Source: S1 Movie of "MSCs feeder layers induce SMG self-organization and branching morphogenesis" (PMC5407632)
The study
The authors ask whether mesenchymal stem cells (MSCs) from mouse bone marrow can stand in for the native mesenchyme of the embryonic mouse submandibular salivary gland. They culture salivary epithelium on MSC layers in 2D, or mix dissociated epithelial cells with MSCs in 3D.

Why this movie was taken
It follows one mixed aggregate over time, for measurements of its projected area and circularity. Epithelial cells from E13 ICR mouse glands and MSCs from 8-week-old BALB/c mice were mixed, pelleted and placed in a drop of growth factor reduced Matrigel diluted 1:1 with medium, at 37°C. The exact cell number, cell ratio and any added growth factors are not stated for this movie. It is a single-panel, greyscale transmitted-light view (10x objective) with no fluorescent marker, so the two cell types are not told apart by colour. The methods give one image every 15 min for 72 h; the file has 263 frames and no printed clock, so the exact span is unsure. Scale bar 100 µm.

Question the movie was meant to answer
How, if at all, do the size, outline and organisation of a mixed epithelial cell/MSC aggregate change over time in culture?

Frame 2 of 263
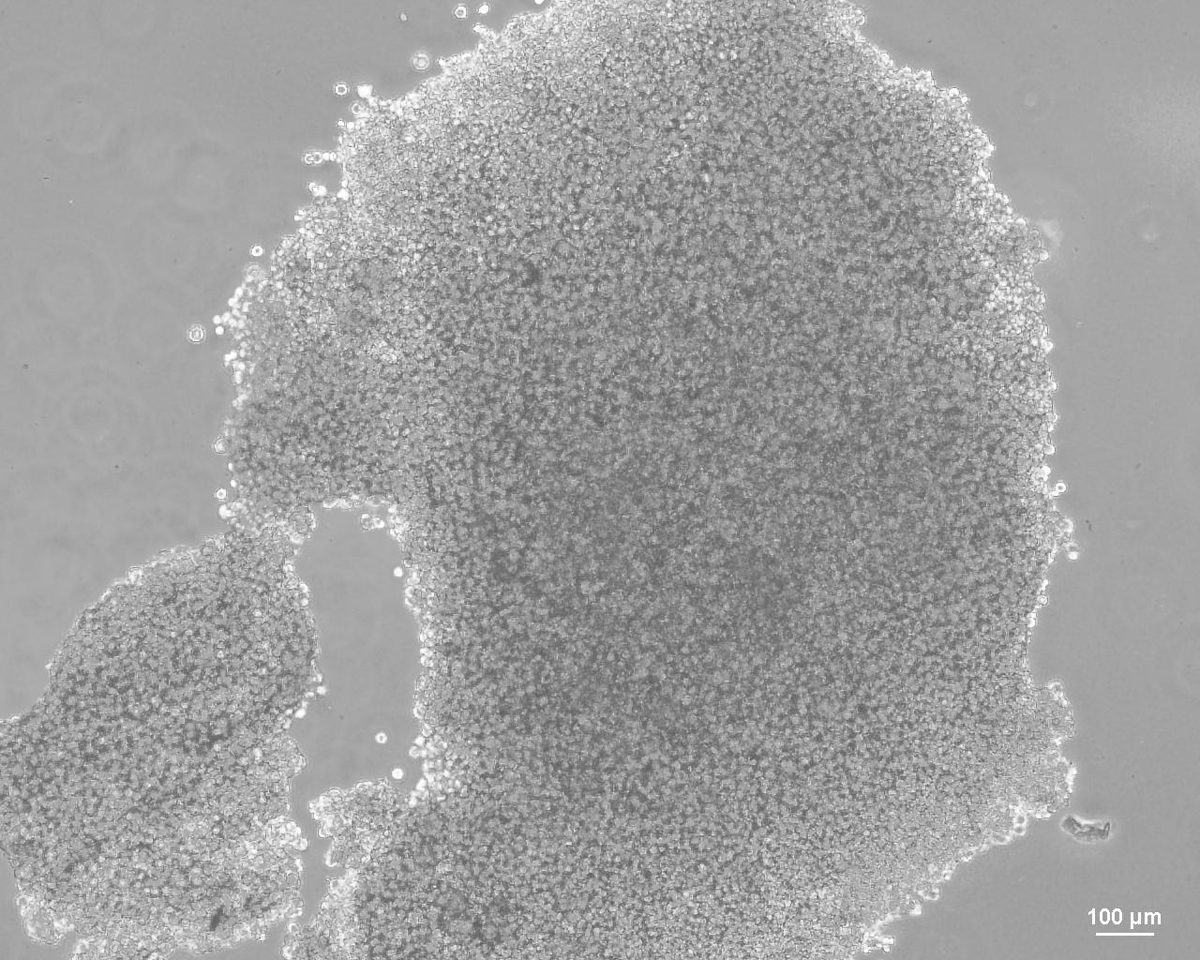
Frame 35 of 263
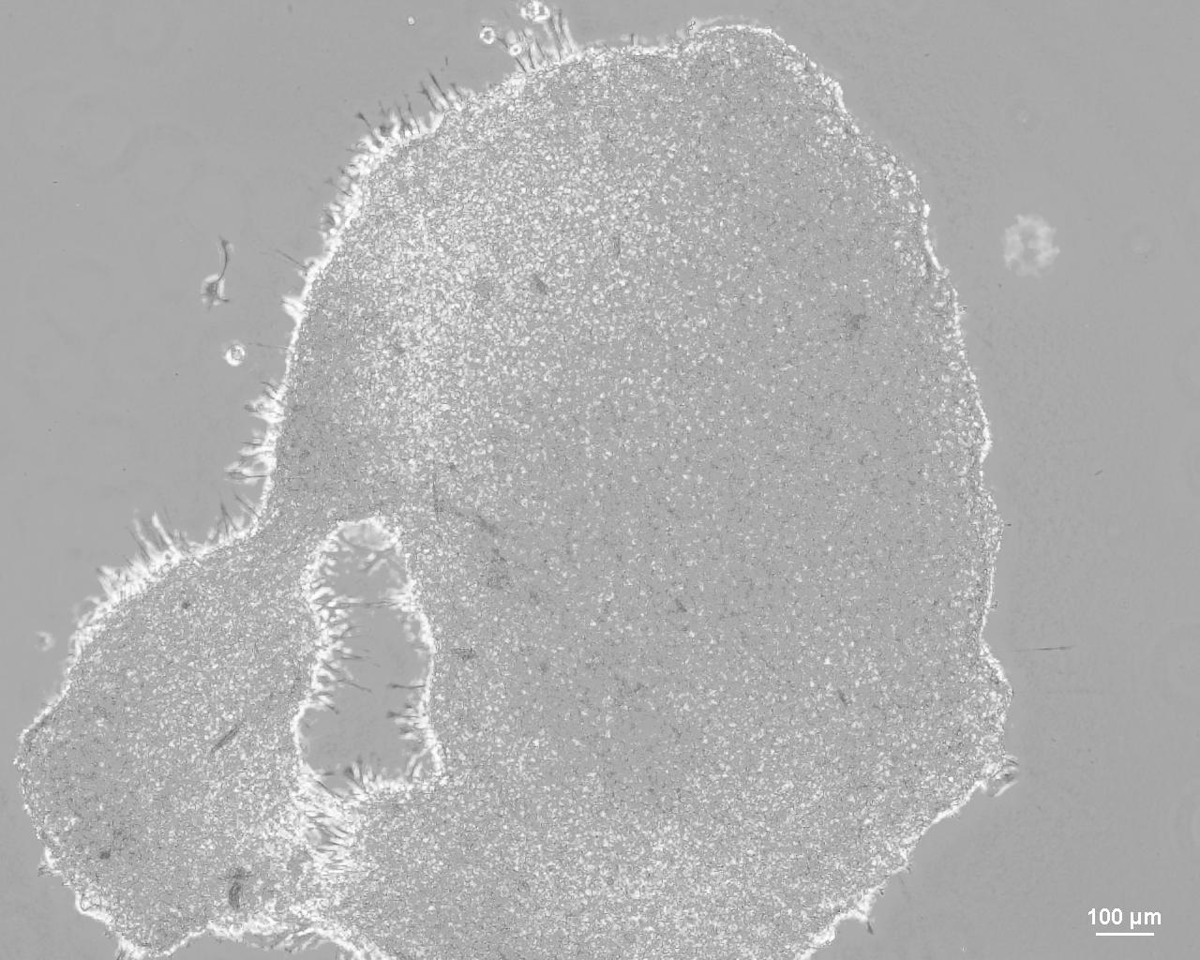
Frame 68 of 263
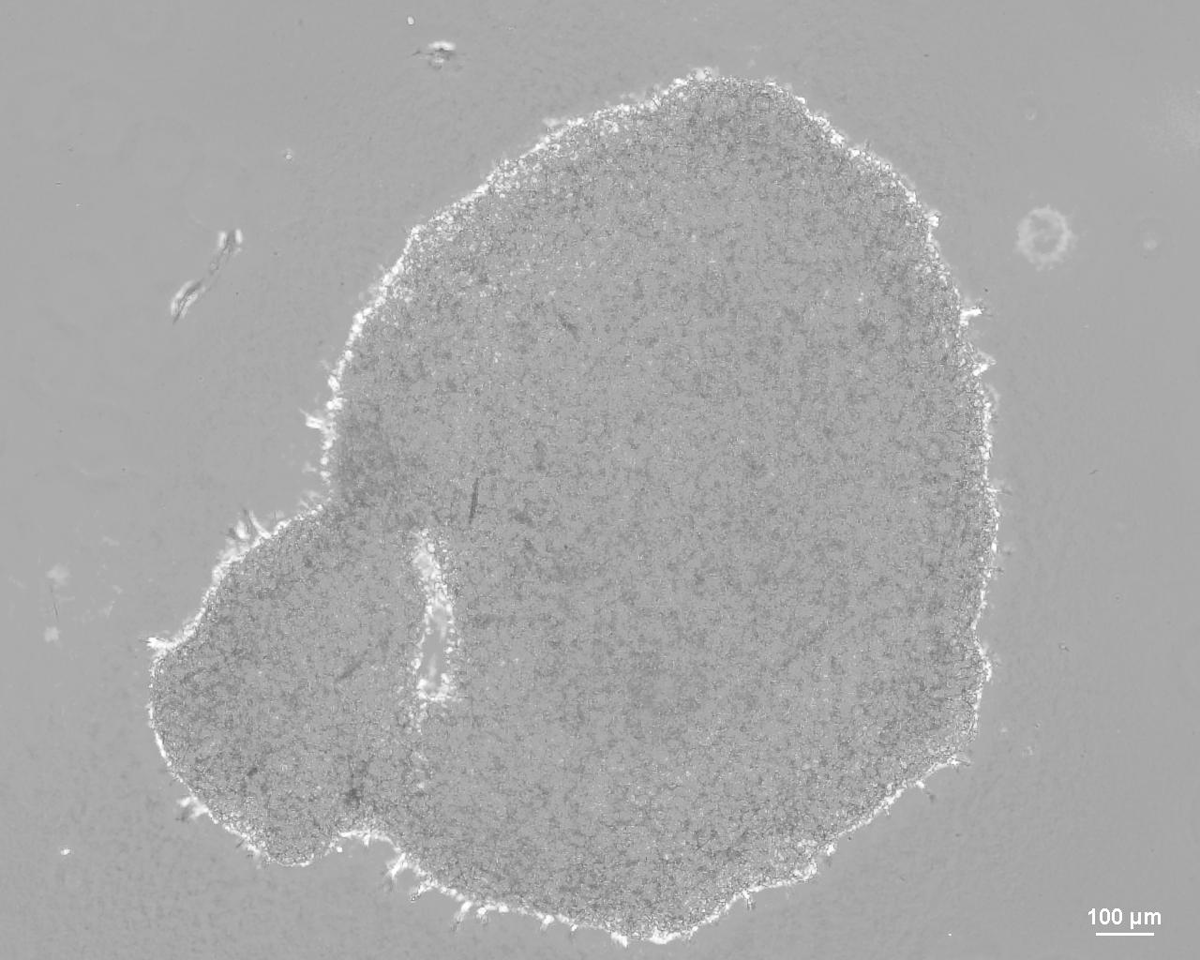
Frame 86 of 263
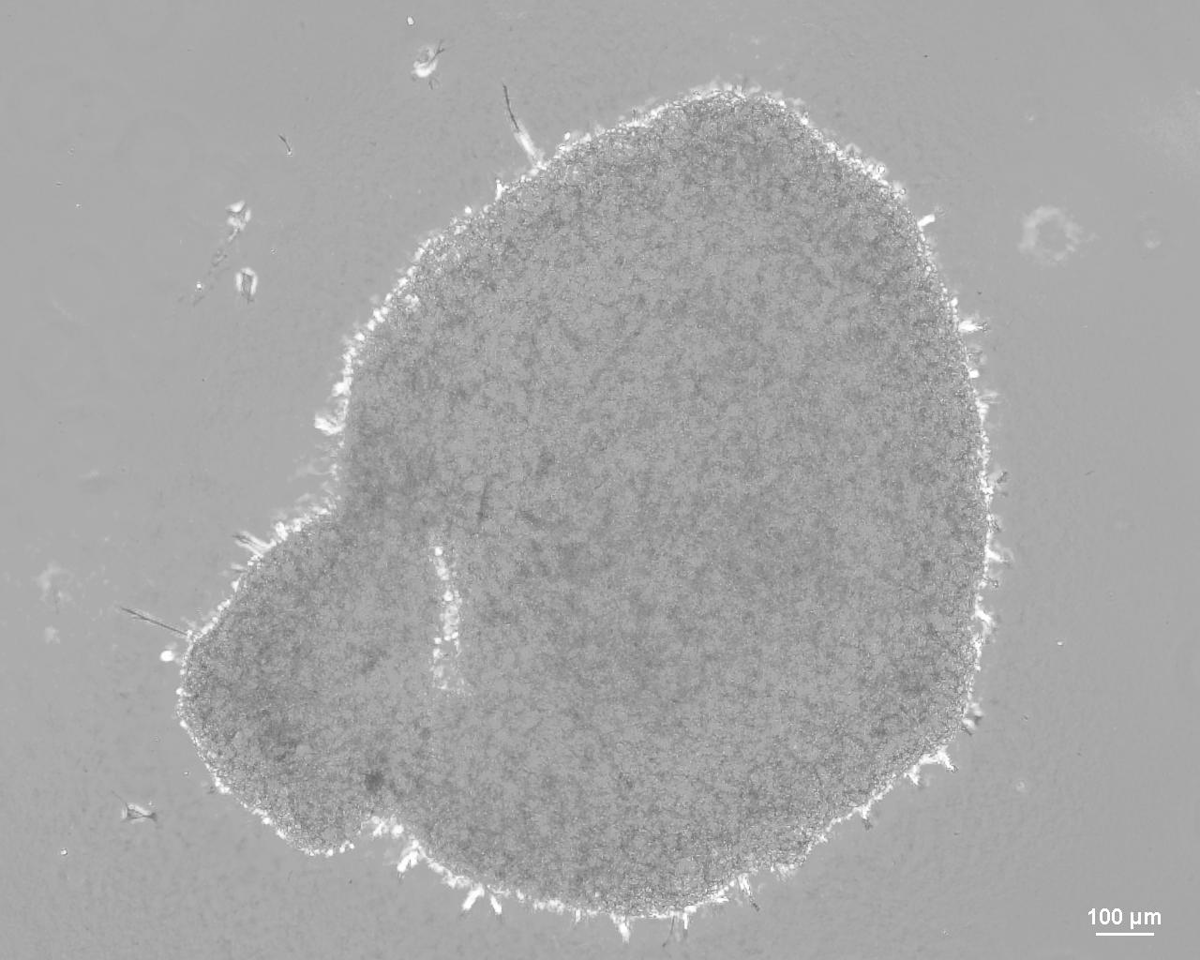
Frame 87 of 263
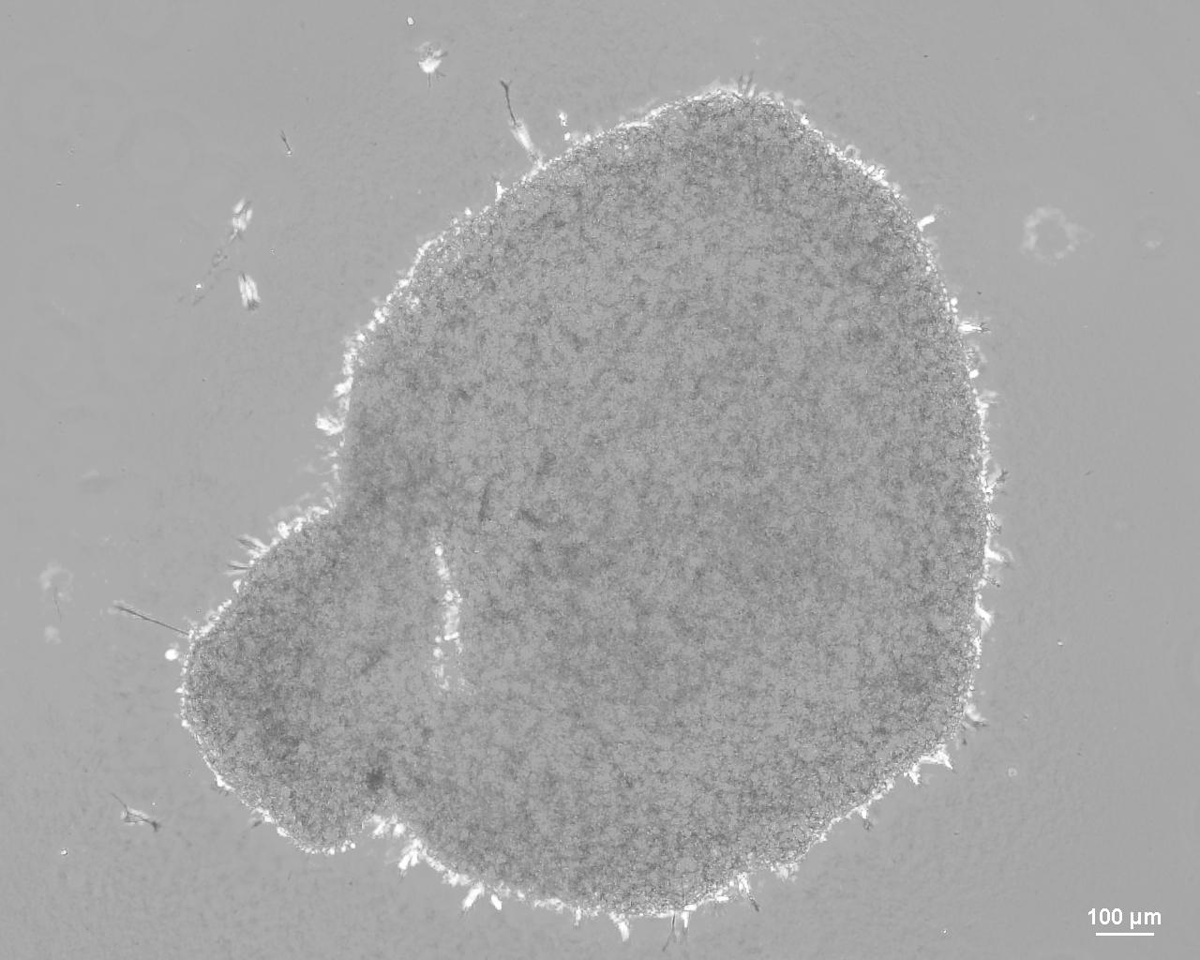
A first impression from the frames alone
The lobe snaps inward and then relaxes, while the main mass hardly moves. Seen: between frames 35 and 38 the lobe edge moves in by roughly 80 µm by eye, and the hole loses a large part of its width. The flank above the lobe and the far margin stay almost in place. The lobe then keeps moving by smaller steps (38-45, 45-53, 53-60). Many of the spikes on its outer edge at frame 35 are reduced by 38. Inference: this looks like elastic recoil after attachments to gel or dish let go, followed by slow viscous relaxation, rather than steady contraction. Hole closure would then be partly a passive result of lobe recoil. A recording gap is possible (72 h at 15 min would give about 289 frames, not 263), but a gap alone does not explain why the lobe moved and the rest did not.

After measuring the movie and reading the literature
Tissue lobe jumps inward in one step
In one film of a mixed clump of salivary and bone-marrow cells shrinking in gel, a side lobe lurches about 60 µm towards the main mass between two consecutive pictures while most of the clump barely moves; the cause, perhaps a lost hold on the surroundings, is untested.

What could not be tested comes first: nothing in this film reports adhesion, force or contractility, there is one aggregate and no second movie, and the peak of the event is a single 15-minute sample. The motion is secure; its cause is not.

A slab of embryonic salivary epithelial cells and bone-marrow MSCs in Matrigel shrinks into a ball. Its side lobe begins to swing at frames 35-37, about 16 µm per frame and 5 degrees in all, then travels 60 µm at 37-38, 20 µm in the next interval, and slows to 6-9 µm. The main mass beside the hole moves 5 µm in the peak interval; centre, right side and upper flank move less. Background and an isolated speck stay still and the global difference has no peak, so a gap or stage jump cannot explain it.

I surveyed 18 sectors of the rim. Only 3, all lobe or neck at 37-38, exceed five times their neighbouring speed; two more, bottom and upper left, show milder bursts; 13 are gradual. There is thus one abrupt event, not release around the whole rim.

The best guess is local loss of anchorage under tension. The notch below the bridge opens first, the lobe then moves nearly rigidly, and shortening at 37-38 lies in bridge (-6.9%) and neck (-8.0%) rather than lobe or main mass, from one tracked pair each. Several measurements do not help. Upper-left outer spikes survive. No gel rebound is seen, and the gel touching the lobe was untrackable. The bridge and lobe pairs lengthen at 35-36, probably a tracking error. The bright-to-grey change I took for peeling happens in all 18 sectors and follows the peak in 5. An active contraction of the bridge fits almost as well.

The first reading also needs narrowing. Motion at 43-47 is a second event carrying flank, neck and lobe, not one slow relaxation. The hole had lost more than half its area before the snap, so its closure is not mainly recoil.

The authors plot this aggregate's area every two hours; the steepest segment, 8-10 h, contains the snap, described only as compaction. Figs 2, 4 and S3 show start and end points. The lobe jump supplies a minor part of that drop.

Contractile sheets that peel and shrink are known (PMC13274700). What is left as new is one unreported instance, and a caution that one projected-area curve may mix detachment with compaction.

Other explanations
(a) Steady contraction plus missing frames: excluded; main mass, background and global difference show no step. 0.01.
(b) Stage shift: excluded by static background. 0.01.
(c) Active burst of contraction in bridge or neck, or hole zipping, without adhesion failure. For: bridge and neck are where shortening is seen, strand-like bridge, surviving outer spikes. Against: rotation lead-in, one-interval peak, rapid decay. No test separates it from release. 0.22.
(d) Gel or dish surface shifting and carrying the lobe. Against: gel above lobe moves 0.7-0.9 px, speck static. Gel touching the lobe untested (correlation 0.3-0.5). 0.06.
(e) Focus change mimicking motion. Against: internal streaks and spots move with the edge. Below 0.01.

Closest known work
Nearest opened: PMC13274700 (passages). Over-confluent NIH-3T3 sheets on PDMS peel spontaneously from edges, shrink strongly on detachment and can stay pinned. Same: contractile cell layer releasing and shrinking. Differs: 2D sheet, stiff polymer, usually scalpel-started. Left as new: only the instance, one lobe of one epithelial/MSC aggregate in Matrigel jumping at about 9 h.
PMC13768457 (passages): spheroids in BME, peripheral aggregates compact and matrix is pulled inward; no abrupt local retraction in passages read.
Abstract only, not opened: PMC6650198 (anchored collagen matrices contract on release); PMC7815929 (axon retraction in bursts set by adhesion patches); PMC9617469 (two-step self-condensation).

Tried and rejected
Time gap, stage shift and focus rejected. A single viscous relaxation over 38-60 rejected (second event at 43-47). Rim-wide sequential release tested and rejected (13 of 18 sectors gradual). Bright-to-grey front as a sign of peeling tested and dropped (18 of 18 sectors, after the peak in 5). First drift script failed, redone. The 'LL corner' patch was contaminated by the aggregate edge; patches touching the lobe decorrelated. Hole-floor width was erratic; not used. In a check patches before frame 34 and near the frame edge are clamped and less sure; the strain pairs are one each with a probable tracking error at 35-36. Many search hits were off-topic, so absence from print is weakly tested.

